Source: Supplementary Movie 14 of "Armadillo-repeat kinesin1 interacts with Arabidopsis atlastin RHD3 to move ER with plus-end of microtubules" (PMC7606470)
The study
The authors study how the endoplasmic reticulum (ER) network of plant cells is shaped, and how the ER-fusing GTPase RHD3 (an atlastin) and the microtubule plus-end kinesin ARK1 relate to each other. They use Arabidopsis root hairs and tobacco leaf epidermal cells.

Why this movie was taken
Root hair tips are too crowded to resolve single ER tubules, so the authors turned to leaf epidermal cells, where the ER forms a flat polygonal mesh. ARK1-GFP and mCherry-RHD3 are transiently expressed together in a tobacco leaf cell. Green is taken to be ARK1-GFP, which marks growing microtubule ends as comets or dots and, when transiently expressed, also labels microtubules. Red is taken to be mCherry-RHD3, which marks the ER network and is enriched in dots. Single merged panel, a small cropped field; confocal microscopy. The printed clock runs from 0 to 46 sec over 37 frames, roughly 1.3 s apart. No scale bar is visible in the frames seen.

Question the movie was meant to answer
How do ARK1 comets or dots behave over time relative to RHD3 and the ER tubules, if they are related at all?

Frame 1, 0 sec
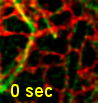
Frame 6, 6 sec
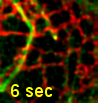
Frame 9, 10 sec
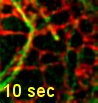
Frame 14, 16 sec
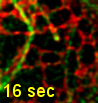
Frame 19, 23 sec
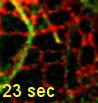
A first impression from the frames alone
The ER-carrying ARK1 end is compact, very slow and shows no clear catastrophe. Frames: the spot covers only about one to two of its own widths in roughly 33 s. It mostly stays a compact blob, not a tapering comet, and never visibly retracts. Established knowledge: cortical plus ends usually grow at micrometres per minute and switch often, and ARK1 has been reported to promote catastrophe. Inference: if the spot is near the resolution limit, this end is slow for a free plus end. Membrane load, stabilisation by the ER link, ARK1 overexpression, or a spot that is not an ordinary plus end could explain it. Without a scale bar the speed is only relative.

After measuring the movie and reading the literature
One ER-leading microtubule end: slow, but not abnormal
In the one event filmed, the kinesin spot at the tip of an extending ER tubule creeps forward at about 2 micrometres per minute without pulling back, which falls within published values for free plant microtubule ends, so there is no sign here, and no proper test either, that carrying ER changes the end.

Three tests that the idea needs could not be run: bound against free ends in the same cell, tubulin or EB1 labelling, and measurement on the raw file. What follows concerns one event in one movie.

An ER tubule extends behind a green ARK1 spot. The first reader saw a compact, very slow spot that never retracts, and suspected membrane load, stabilisation, overexpression, or a spot that is not a plus end.

Seen: the spot advances almost linearly through frames 1-34, 10.6 px raw and about 12 px after drift correction, with no backward excursion beyond about 1 px. That is two to three spot widths, not one to two. Its roundness carries little weight, because pixels saturate at the spot and the images were deconvolved; a faint shaft is visible behind it.

Calibrated: Fig 9a shows the same event with a scale bar, giving about 0.092 um per pixel. Seven figure panels matched by eye imply about 0.87 s per frame, in agreement with the 0.873 s in the review file, while the movie prints 1.28 s. The printed clock probably exaggerates slowness about 1.5-fold. The speed is 0.035-0.043 um/s, or 0.024-0.029 on the printed clock.

Compared: the authors quote free ends at 0.053 +/- 0.03 and 0.083 +/- 0.046 um/s, in Arabidopsis rather than tobacco. This end is at the low side but roughly within one SD. At a published 0.776 catastrophes per minute, about 69% of ends would show none in this window, so their absence says nothing.

Against this reading: the event is about 2 SD slower than the authors' mean for ER-carrying ends, 0.099 +/- 0.027 (n=28), and I cannot explain it. The uncoupled ARK1 mutant gives conflicting answers: about 0.036 um/s from my reading of Fig 9d, equally slow, but two Movie 15 traces at 0.42-0.44 px per frame could be about twice as fast if that movie has larger pixels, as rough matching suggests. So whether slowness follows ER attachment is undecided. My reading of the Fig 9b ridge, about 1.5 um, also exceeds my tracked distance. After frame 34 the spot fades together with an unrelated bundle, so its end is ambiguous.

The paper already shows this event in Fig 9a-b and Supp Fig 5, reports the class as slow, and argues that it matches free ends. What remains is a calibration, an outlier and a clock mismatch, not new biology. The likeliest account (about 68%) is an ordinary, slowish plus end seen briefly; load, stabilisation and a non-end spot are untested and not excluded.

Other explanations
1) Membrane load slows the end (about 12%). For: slower than its class mean; Movie 15 ends possibly twice as fast; growing tips bear about 0.5 pN in vitro. Against: the Fig 9d reading is equally slow, and the class mean itself is for ER-carrying ends, so load as such does not explain why this one is slower.
2) The ER link prevents catastrophe (about 5%). For: no retraction in 34 frames. Against: only about 0.4 catastrophes expected; 1 uncoupled trace in Movie 15 also runs about 40 frames without retraction.
3) Spot is not an ordinary plus end (about 8%). For: roundish, no tubulin or EB1. Against: shaft behind it, forward-only motion, leads the red tubule (Fig 9b).
4) Overexpressed ARK1 slows ends generally: untested, may contribute to the best reading.
5) Display effects: the printed clock probably overstates time about 1.46x (about 85%, matched by eye on 7 panels plus the stated 0.873 s); deconvolution and saturation may round the spot. This exaggerates slowness but does not create it.

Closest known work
Nearest opened: PMC7606470 (source). Same event, class speed and kymograph. Left over: only my calibration, the class-mean mismatch and the clock mismatch; no new biology.
PMC6124560 (opened, passages): Arabidopsis catastrophe 0.776/min; no ER.
PMC7090928 (opened, passages): reconstituted membrane tubulation by growing tips, plots free against membrane-contacting growth rates; animal proteins in vitro.
PMC4176440 (Eng & Wasteneys 2014): could not be opened; values second-hand.
Hamada 2014: not found, known only through the source text.

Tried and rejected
Stage drift as the cause of the slowness: the scene drifts about 1-2 px opposite to the spot, so correction makes it faster. Automated tracking of a deltaARM spot hopped between spots and was discarded. Matching Movie 15 to Fig 9c was not secured; rough estimates of 0.16-0.19 um/px would give about 0.07-0.08 um/frame, against my Fig 9d reading of about 0.036, so I no longer claim that uncoupled ends are equally slow. Fig 9b: the ridge spans about 1.5 um by my reading, more than the about 1.0-1.1 um I tracked; its row count is uncertain (about 72 rows or 37 frames), giving 0.024-0.047 um/s, not an independent check.

